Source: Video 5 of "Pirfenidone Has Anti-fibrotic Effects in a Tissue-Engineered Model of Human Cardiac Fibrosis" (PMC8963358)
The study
The authors embed human iPS cell-derived cardiomyocytes and human fetal cardiac fibroblasts in a gelatin methacryloyl (GelMA) hydrogel to make small 3D cardiac tissue constructs. They vary cell density and cell ratio, then use the constructs to study fibrosis induced with TGF-β1 and to test a drug, pirfenidone.

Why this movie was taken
It is part of the basic functional description of the constructs. A living construct was incubated for 1 h at 37°C with the calcium dye Cal520 (green, brighter when calcium rises). Single panel, with no labels, clock or scale bar. The methods name a Leica SP8X confocal microscope for calcium imaging. The cell density, cell ratio, gel concentration and day of culture are not stated for this movie, and no TGF-β1 or drug treatment is mentioned. Frame interval and scale are not given; many of the file's frames are duplicates.

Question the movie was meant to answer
Does the calcium signal in the construct change over time, and if so, where and with what timing across the construct?

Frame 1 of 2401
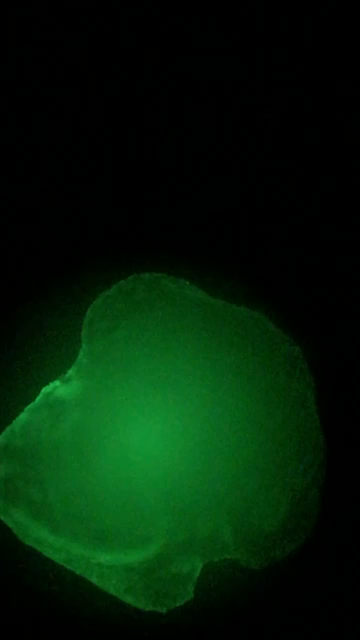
The construct is a small piece of engineered heart tissue in which human iPS cell-derived cardiomyocytes and fetal cardiac fibroblasts share a soft GelMA gel. In cardiomyocytes generally, an action potential opens L-type calcium channels, the entering calcium releases more from the sarcoplasmic reticulum through ryanodine receptors, and the rise drives contraction before SERCA and the sodium-calcium exchanger clear it. iPS cell-derived cardiomyocytes often pace themselves, and where gap junctions link them one cell's firing can recruit the rest. Fibroblasts do not fire action potentials, but they remodel the matrix and can separate or electrically load the myocytes. Cal520 brightens as cytosolic calcium rises, so the movie tests whether the tissue fires, and whether it does so together, as a travelling wave or in isolated patches.

Here the dye-loaded tissue fluoresces throughout, with no single cells resolved. The lobed outline and the bright curved band along one margin suggest a gel that has folded or curled, perhaps partly through cell traction, stacking more cells in the light path. The brighter centre may likewise reflect thickness or uneven illumination rather than higher calcium. One frame cannot separate resting from active tissue, so this is only a reference level.

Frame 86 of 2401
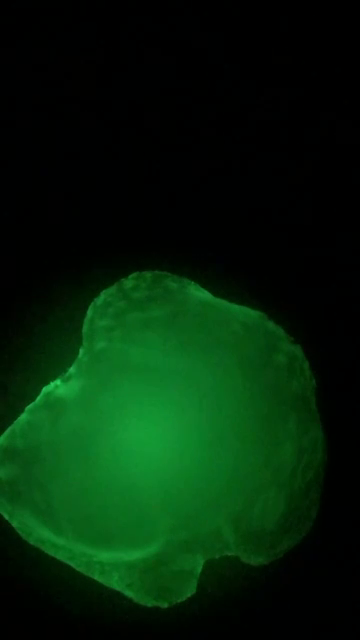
The construct fires a calcium transient that spreads across it. Cal520 is already bright in the folded band, flap and notch in the first frame. It then rises along the opposite rim within about 5 frames, in the shoulder beside the upper lobe by about frame 15, and last in the lobe itself by about frame 25. The shoulder nearly doubles and the lobe gains about 40%. The thick centre gains only about 8%, probably because a large steady background hides its change. Cardiomyocytes have probably recruited one another through gap junctions, each releasing sarcoplasmic calcium after L-type entry. A settling recording or a change in exposure would not brighten regions in sequence.

Calcium peaks near frame 55, and by the end the outer fold is already dimming while the lobe is still at its peak. The lobe's streaks appear as it brightens, so its earlier smoothness was that of tissue that had not yet fired; the streaks are probably groups of cells.

The flap moves inward by about 1.4% of the construct's length and the upper edge moves the same way by less than half as much. Myocytes shortening a soft gel would do this, although one movement cannot exclude drift or tilt. A repeat would make the case for beating.

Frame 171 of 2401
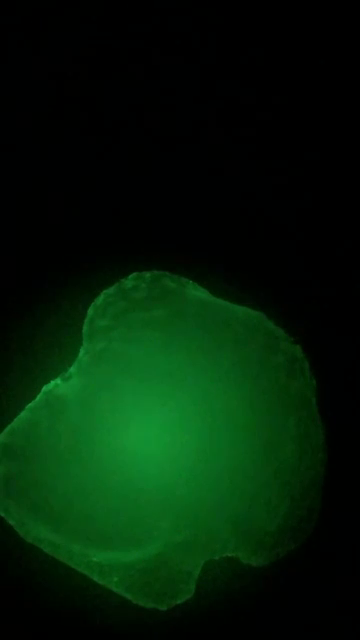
The construct is clearing calcium from its cytosol after firing. Cal520 falls smoothly everywhere, but not in step: the folded band and opposite rim are dimming from the start, while the upper lobe holds near its peak until about frame 110 and only then declines. That is what tissue that fired last should do. Cardiomyocytes are probably returning calcium to the sarcoplasmic reticulum through SERCA and exporting it by sodium-calcium exchange. The thick centre falls too, by about 6%, over resting dye signal and out-of-focus light.

The flap reaches its innermost position just after the interval begins and then eases outward by about 0.7% of the construct's length. The fold's outer edge is still moving inward until about frame 125, and the upper edge ends almost where it started. Regions therefore pull and let go at different times, which drift of the whole construct would not produce and staggered contraction would.

Together, the ordered rise and fall form one transient. Bleaching could add to the dimming, but it would not wait longer in the lobe; a renewed rise at the same sites would settle it.

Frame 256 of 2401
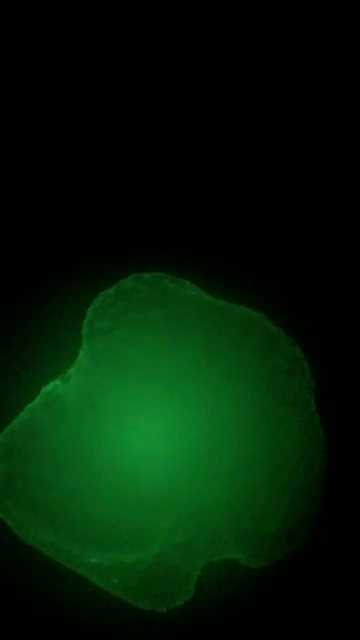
The construct finishes most of its recovery and does not fire again here. Cal520 keeps falling in the fold, flap, rim and upper lobe, more slowly than before, with no front and no patch rising on its own. SERCA and sodium-calcium exchange probably slow as cytosolic calcium nears rest, and slow release of calcium from the dye could lengthen the tail.

The lobe's streaks and the fold's texture fade as calcium falls, as expected if they are active cells. The centre loses only about 3%, again over a large steady background, so uniform bleaching explains little of the decline.

The flap, the fold's outer edge and the upper edge all return outward along the path they took, the flap by about 0.6% of the construct's length and the upper edge by about 0.4%. Much of this is the construct settling back as a whole, with only slight lengthening, as elastic recoil of an anchored gel would give. Without a second transient, regular beating is still unproven.

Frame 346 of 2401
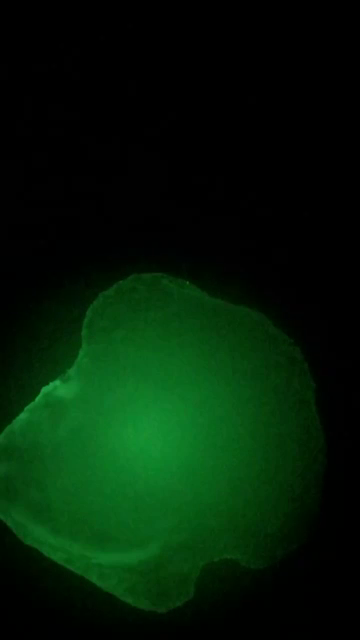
The construct fires a second calcium transient. After a long quiet stretch, Cal520 starts to rise at about frame 341 at the outer end of the folded band, where the tissue leaves the field. By frame 346 it has jumped along the fold, the adjoining flap, the notch below the upper lobe and the margin between notch and cropped edge. The upper lobe and opposite rim are still at rest. The rapid recovery of signal shows that bleaching had not silenced this tissue, and a change in exposure would not favour one side.

Cardiomyocytes there have probably depolarised, with L-type entry triggering ryanodine-receptor release. The earlier transient reached the lobe and rim after this side, so this is probably the same kind of wave caught before it crosses. The lead of the outer fold over the notch and flap is only about 5 frames, and its source could lie beyond the cropped edge. The outline has barely moved yet, as expected if contraction follows calcium.

The bright fold and smooth lobe of the first frame match this state, slightly later in the beat, so the recording opened just after a firing.

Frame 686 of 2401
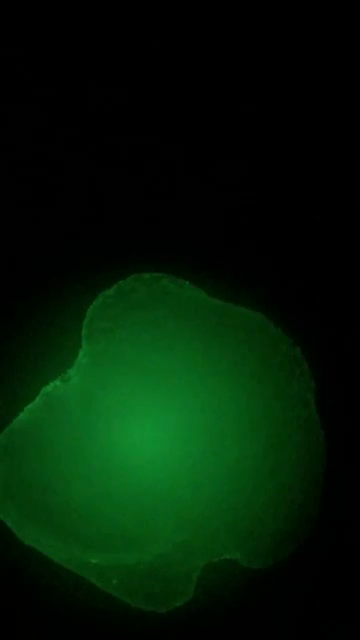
The construct carries this calcium wave through all its visible tissue and then recovers. After the fold, notch and flap, the opposite rim rises about 12–17 frames after onset, the shoulder at about 25, and the upper lobe last at about 35. This is the order of the opening beat, so a single wave relayed by gap-junction-coupled cardiomyocytes is more likely than a separate late firing site. The thick centre rises at intermediate times, by about 12% over a large steady background.

Calcium peaks 55–80 frames after onset and then falls much more slowly than it rose, halfway by about 130–170 frames and close to rest only after nearly 300. SERCA and sodium-calcium exchange are probably restoring rest, fast at first and then slowly.

The margin between notch and cropped edge moves inward almost as soon as calcium rises there. The flap follows from about 20 frames and is farthest in at about 100, by 1.6% of the construct's length, while the upper edge shifts the same way by half that. The construct therefore shortens by nearly 1% as it is displaced, then recoils, as contraction of an anchored gel would give.

By frame 686 the outer end of the fold is rising again while the rest is still at rest, so a new beat is starting.

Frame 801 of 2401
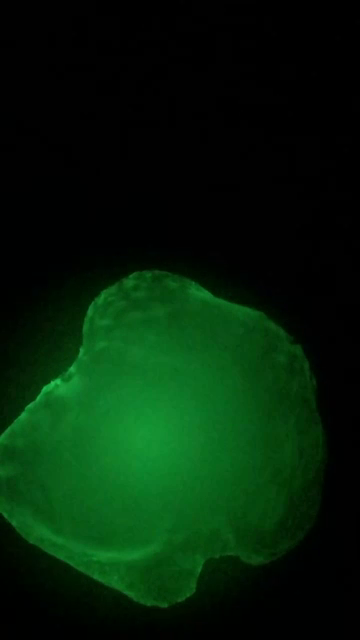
The construct fires again, and the calcium rise follows the same order as the last beat. The outer end of the fold leads, and within about 5 frames Cal520 is bright along the fold, flap, notch and neighbouring margin. The opposite rim is half risen about 15 frames after onset, while the upper lobe is still nearly smooth; the shoulder and then the lobe follow by about 35. The repeated order favours a consistent pacemaking region at or beyond the cropped edge near the outer fold, with coupled cardiomyocytes relaying excitation.

Calcium holds near its peak for a few tens of frames, then begins a slow decline and is still above rest, consistent with slower clearance.

The flap moves inward and is farthest in near the end, with the upper edge following by about half as much, as in the previous beat. The unequal displacement shows slight shortening on top of whole-construct movement.

The last two onsets are about 345 frames apart, and the recording opened just after an earlier one, so the tissue beats regularly. This is probably spontaneous, although external pacing cannot be excluded.

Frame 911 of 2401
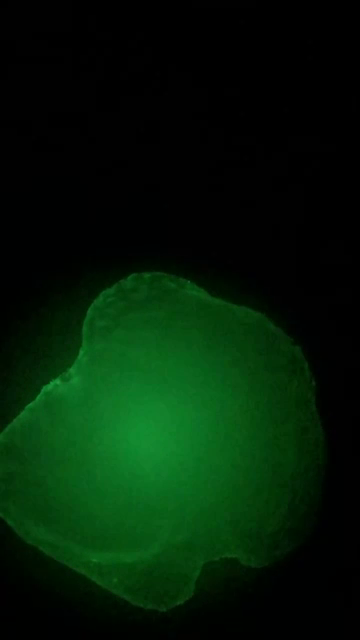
The construct is relaxing from its latest beat, with no new firing. Cal520 falls smoothly over about 110 frames in the folded band, flap, notch margin, upper lobe and opposite rim. Recovery therefore takes far longer than the rise, as expected when SERCA and sodium-calcium exchange remove calcium that ryanodine receptors released quickly; dye binding may stretch the tail further. The outer fold and opposite rim have lost half their gain about 130 frames after onset, the lobe only at about 170. The lobe fired about 30 frames after the fold, so much of its late recovery simply follows from its late firing.

The flap and upper edge move back together as calcium falls, the flap by about 1.1% of the construct's length and the upper edge by less than half of that, reversing the shift seen after the rise. This repeated matched return strengthens the case for contraction and relaxation of an anchored gel over random drift: the tissue both lengthens and slides back.

A few bright points in the flap stay visible as the surrounding tissue dims; they are probably dye-rich cells or debris that do not follow the beat.

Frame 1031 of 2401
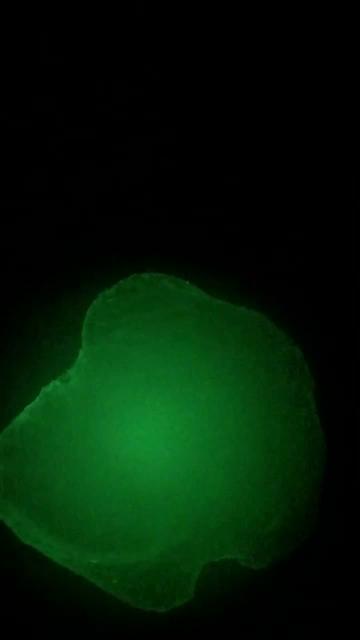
The construct finishes recovering, then starts another beat, caught here near its start. Through frame 1011 Cal520 keeps fading slowly in the fold, notch margin, lobe and opposite rim as the cardiomyocytes clear calcium. Within the next 20 frames it jumps at the outer end of the folded band, where the tissue leaves the field, and rises more faintly along the margin between there and the notch. The rest of the fold, the flap, the lobe and the opposite rim remain near rest.

The outer end of the fold therefore leads again. This supports a fixed source there or just beyond the cropped edge, with excitation then spreading to the notch, the flap and onward. The fold's thickness could exaggerate an early signal, but it would not make it start sooner than its neighbours beat after beat.

The onset comes about 345 frames after the last, supporting a regular rhythm. The outline has barely moved, consistent with calcium rising before contraction.

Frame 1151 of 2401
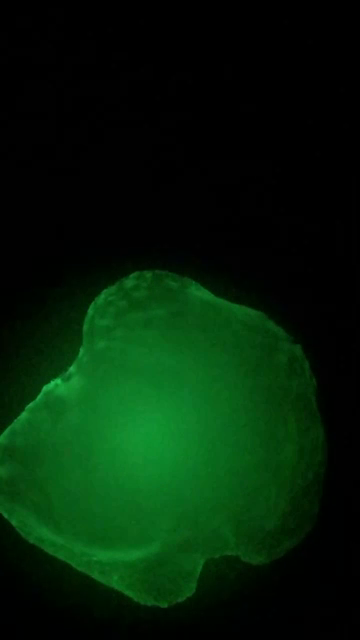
The construct completes the beat that began at the outer end of the fold. Within 20 frames Cal520 is high along the whole fold, the notch and the flap, the opposite rim is about half risen and the shoulder is starting, while the upper lobe is still near rest; the lobe is clearly brighter 20 frames later. This further repeat of the order strengthens the case for one consistent source relayed through coupled cardiomyocytes, probably at or beyond the cropped edge.

Calcium stays near its peak for about 40 frames, then falls. The fold dims first, while the lobe's patches remain distinct, as expected if the side that fired first also recovers first.

The margin between notch and cropped edge moves inward within about 10 frames of onset. The flap has made about half of its inward movement when calcium peaks and is farthest in as the fold is already dimming, whereas the fold's outer edge only starts inward near the calcium peak. The upper edge moves the same way as the flap by roughly half as much, so the construct shortens by nearly 1% while being displaced as a whole. The staggered lags fit calcium-triggered contraction pulling on a soft, viscoelastic gel from region to region.

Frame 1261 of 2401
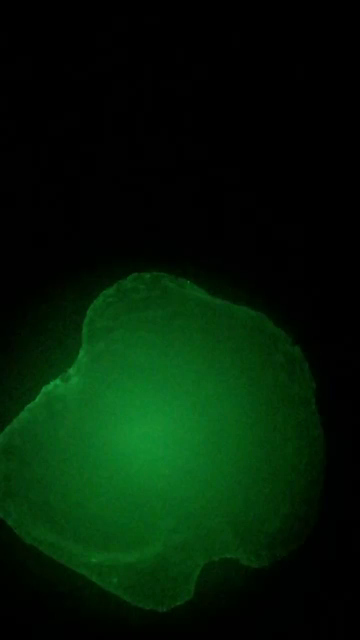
The construct relaxes from this beat without firing again. Cal520 falls smoothly through the fold, flap, notch margin, upper lobe and opposite rim over these 110 frames, with no secondary rise, so its cardiomyocytes are probably still returning calcium to the sarcoplasmic reticulum and exporting it. The fold remains faintly distinct at the end, when the lobe's streaks are nearly gone, but that reflects how bright and thick the fold is. Relative to its own gain, the outer fold reaches half recovery about 40 frames before the lobe, so the early-firing side does recover first.

The flap moves outward as calcium falls, and the upper edge shifts the same way by about half as much. The same return has followed every calcium rise so far, which makes drift a poor explanation and favours weak contraction and recoil of an anchored gel.

Bright points in the fold and flap, and a patch at the notch, persist through the decline, so part of their signal does not follow the beat. The long quiet recovery leaves the rhythm slow and unbroken so far.

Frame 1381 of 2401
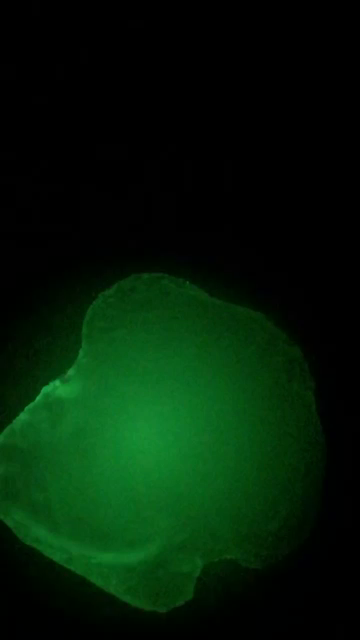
The construct finishes its recovery and fires the next beat on schedule. Over about 100 frames Cal520 keeps fading in the fold, flap and notch margin, as expected if SERCA and sodium-calcium exchange are still lowering cytosolic calcium. Within the following 20 frames it jumps along the fold, the neighbouring flap, the notch and the margin running to the cropped edge.

The far corner of the flap is less than halfway up, and the upper lobe and opposite rim remain near rest. This catches activation slightly later than the previous onset, when only the outer fold was clearly bright, and supports a wave relayed by coupled cardiomyocytes from the cropped side. The dimmer tissue at that edge between fold and notch is rising at the same time, about halfway to its own peak. The whole cropped side therefore fires as one front within a few frames, and its source may lie at or beyond the edge.

The onset again follows the last by about 345 frames, which favours a stable pacemaker, though external pacing would look the same. The outline has barely moved, so contraction is not yet evident.

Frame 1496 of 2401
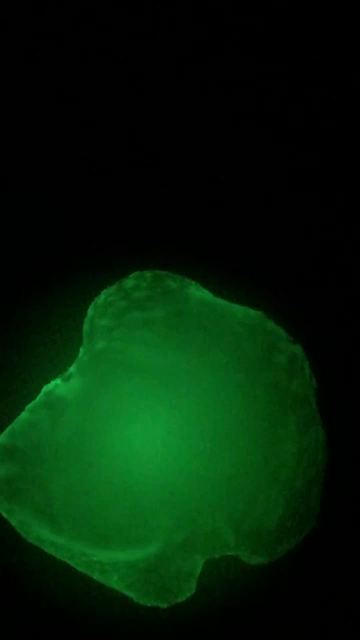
The construct completes this beat, and the upper lobe fires last. Within 19 frames Cal520 has filled the flap's far corner and risen along the opposite rim and the shoulder beside the lobe, yet the lobe stays nearly smooth; its streaks brighten only in the next 19 frames. The lobe borders the early-firing notch, so distance alone does not explain its delay. Within the lobe, the shoulder side brightens before the side facing the notch. Excitation therefore probably arrives by a longer route around the far margin because cardiomyocyte coupling from the notch is poor, perhaps where fibroblasts or gel separate them, but deeper conduction paths are hidden.

Calcium stays high for a few tens of frames, then the fold and flap begin to dim while the lobe remains patterned, as expected if the lobe fired later. The flap moves inward mostly after the rise, and the upper edge follows by about half as much, repeating the lagged, weak contraction.

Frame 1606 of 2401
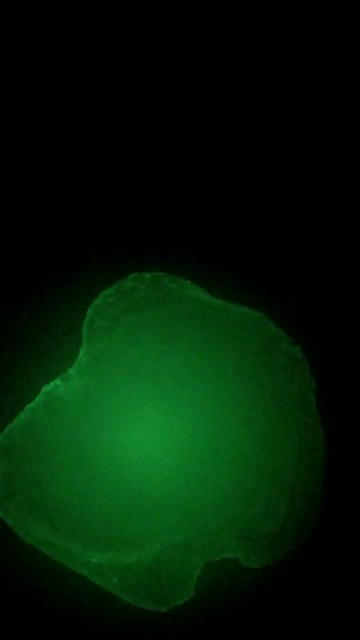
The construct relaxes from its latest beat, with no new firing and no secondary calcium rise. Cal520 falls smoothly in the fold, flap, opposite rim and lobe, and the steepest loss in the fold comes in roughly the first 70 frames before the decline slows. This shape fits SERCA and sodium-calcium exchange working hardest while cytosolic calcium is high, with slow dye unbinding perhaps adding to the tail. The lobe fired last and is also among the last to reach half recovery, about 20–40 frames after the fold; its streaks and the fold both remain faintly visible at the end.

The flap returns outward and the upper edge follows by less than half as much, so the tissue lengthens along that axis by about 0.7%, and by about twice that between notch and fold, while the width of the lobe barely changes. Such small strain suggests that the cardiomyocytes work against a gel, and perhaps fibroblast-made matrix, that resists them, or that their pull is poorly aligned.

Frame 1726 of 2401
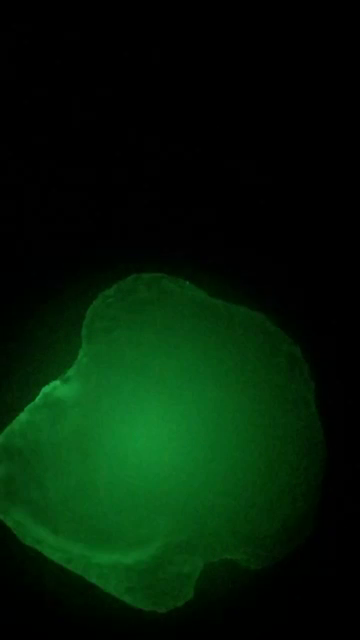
The construct finishes relaxing and fires another beat on schedule. Through frame 1706, Cal520 fades slowly in the fold, flap and notch margin, with the loss becoming very small. No patch fires out of step, which argues against independent pacing groups in the visible tissue, although the thick centre could hide them. There is also no visible ramp before the beat. That is not surprising, because pacemaker depolarisation is largely a change in membrane voltage that can occur with little bulk calcium rise.

Within the next 20 frames calcium jumps together along the fold, much of the flap, the notch and its adjoining margin, while the upper lobe and opposite rim stay near rest. The onset again comes about 345 frames after the last, supporting one stable source. The dimmer tissue between fold and notch at the cropped edge is also rising, so one connected front, rather than two separate sites, best explains the early activity on that side.

Fold and flap show no clear inward pull yet, consistent with calcium preceding contraction.

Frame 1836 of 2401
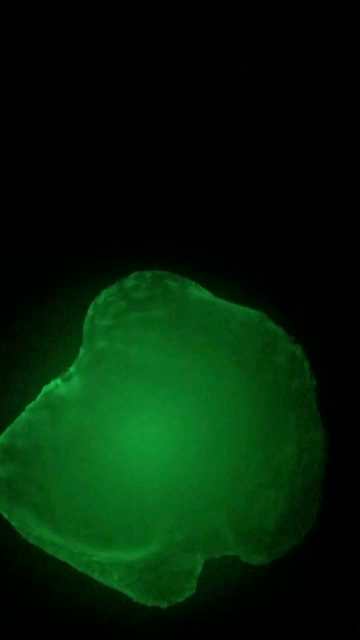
The construct carries this beat through to its last region, the upper lobe, and then begins clearing calcium. Within 18 frames Cal520 fills the flap, rises along the opposite rim and lights the shoulder beside the lobe, while the lobe stays smooth; its streaks appear only in the next 19 frames. The shoulder leads the lobe again, which favours a fixed conduction path around the far margin, with weak coupling between notch and lobe, over chance delay. Deeper routes remain hidden.

The lobe's streaks reappear in the same places and outlast the peak in the fold and opposite rim, so they are probably fixed groups of cardiomyocytes. They run mostly across the lobe, and those in the opposite rim lie obliquely. If these mark cell alignment, fibres pulling in different directions could explain the small net shortening.

The flap is about halfway through its inward movement when calcium peaks and completes it while calcium falls, and the upper edge follows by about half as much, again fitting delayed, weak contraction against an anchored gel.

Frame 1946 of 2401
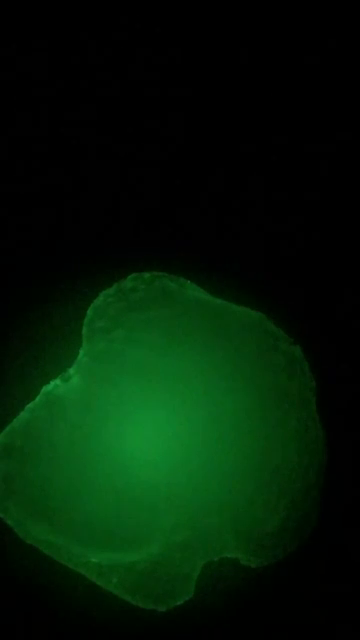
The construct relaxes again, with no new firing and no secondary calcium rise. Cal520 falls smoothly along the fold, flap, opposite rim and shoulder, mostly in about the first 70 frames and then more slowly. This repeats the previous recovery closely, so calcium removal looks stable from beat to beat. Cardiomyocytes are probably refilling the sarcoplasmic reticulum through SERCA, with sodium-calcium exchange exporting the rest, in time for the next release.

The lobe's streaks fade in place and remain faintly visible, as expected for fixed cell groups that fired last. A patch at the notch and bright points in the fold and flap persist, so those sites still carry signal that does not follow the beat, perhaps from dye trapped in organelles or dead cells.

The flap eases outward as calcium falls, and the upper edge follows by about half as much, with little change in width. This again fits elastic recoil after a weak contraction, although whole-construct movement contributes.

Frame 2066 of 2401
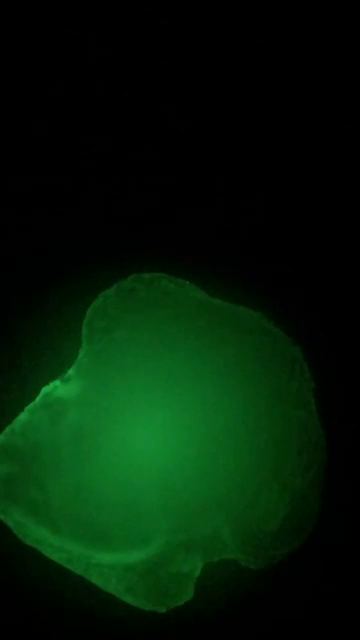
The construct finishes recovering and fires its next beat, again on the side by the cropped edge. Through frame 2046, Cal520 settles slowly in the fold, flap and notch margin with no stray local firing. Within the next 20 frames it jumps along the fold, the adjoining flap, the notch and its margin. The flap's far corner is dimmer, and the upper lobe and opposite rim remain near rest, so this is probably the same wave caught before coupled cardiomyocytes relay it onward.

Patches also brighten at the cropped edge between fold and notch, again together with their neighbours. Cardiomyocytes there probably fire too, which supports one connected wave over two separate sites, though its source is still unseen.

The onset follows the last by about 335 frames, slightly sooner than the usual 345 or so, so the rhythm varies by only a few percent. That fits a stable pacemaker, and external pacing cannot be excluded. Fold and flap show no inward pull yet, as expected if contraction lags calcium.

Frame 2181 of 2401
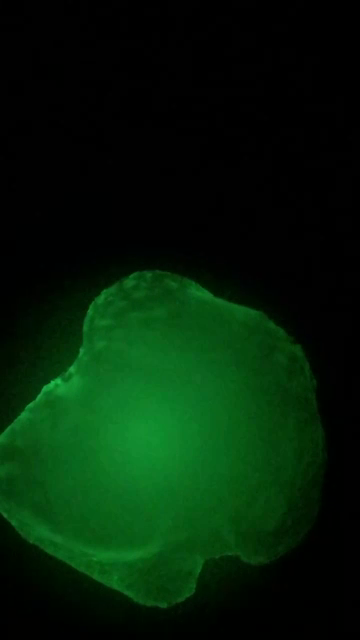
The construct relays this beat to the upper lobe, which again fires last, and then starts to recover. Within 19 frames Cal520 fills the flap and rises along the opposite rim and the shoulder while the lobe is still nearly smooth; its streaks appear in the next 19. The shoulder leading the lobe once more makes a fixed conduction path more likely, probably around the far margin.

The wave therefore ends beside the notch, one of the first sites to fire, yet the notch does not fire again. Its cardiomyocytes still hold raised calcium and are probably refractory. In other cardiac tissue, slow conduction around a poorly coupled region can allow re-entry, but here every visible region fires once per beat, with activation taking only about a tenth of the cycle.

The fold then dims while the lobe's streaks persist. The flap moves inward mostly after the calcium rise and stays there, with the upper edge following by about half as much, as expected if weak contraction lags calcium.

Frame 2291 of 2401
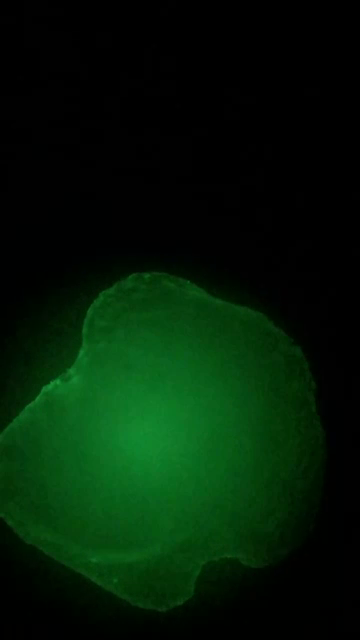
The construct relaxes from this beat without firing again, repeating the earlier recoveries. Cal520 falls smoothly in the fold, flap, opposite rim and lobe, faster in about the first 70 frames than afterwards, so cardiomyocytes are probably clearing calcium through SERCA and sodium-calcium exchange at much the same rate each cycle.

The faint patches at the cropped edge between fold and notch also fade. They rise and fall with the beat, which strengthens the view that excitable cardiomyocytes fill that gap and that one connected wave passes there.

Bright points in the fold and flap, and the large central signal, persist. Fibroblasts also take up such dyes and do not fire, so they may supply part of this steady background, alongside resting myocyte signal and out-of-focus light.

The flap eases outward and the upper edge follows by about half as much, again consistent with recoil after weak contraction.

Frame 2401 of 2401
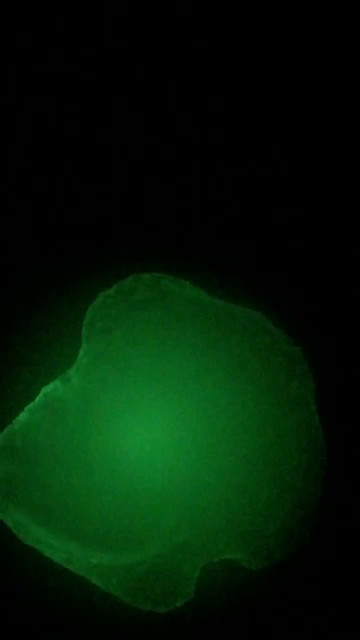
The construct clears the last of the previous beat's calcium and then starts another just as the recording ends. Through frame 2383, Cal520 fades only slightly in the fold and margins, with no stray local firing. By frame 2401 it jumps along the outer fold and the margin between the cropped edge and the notch, and more weakly in the adjoining flap, while the flap's far corner, opposite rim and upper lobe stay near rest. Cardiomyocytes on this side have probably depolarised first again, and the recording stops before they are seen to recruit the rest.

The onset comes about 340 frames after the last, so the rhythm stays regular to the end, from a stable pacemaker or external pacing. Taken together, the beats show tissue that fires as one coupled unit in a repeatable order, with fast release and slow recovery. The source, the beat rate in real time and the fibroblasts' influence on conduction remain unresolved. The outline has not yet moved clearly, consistent with contraction following calcium.

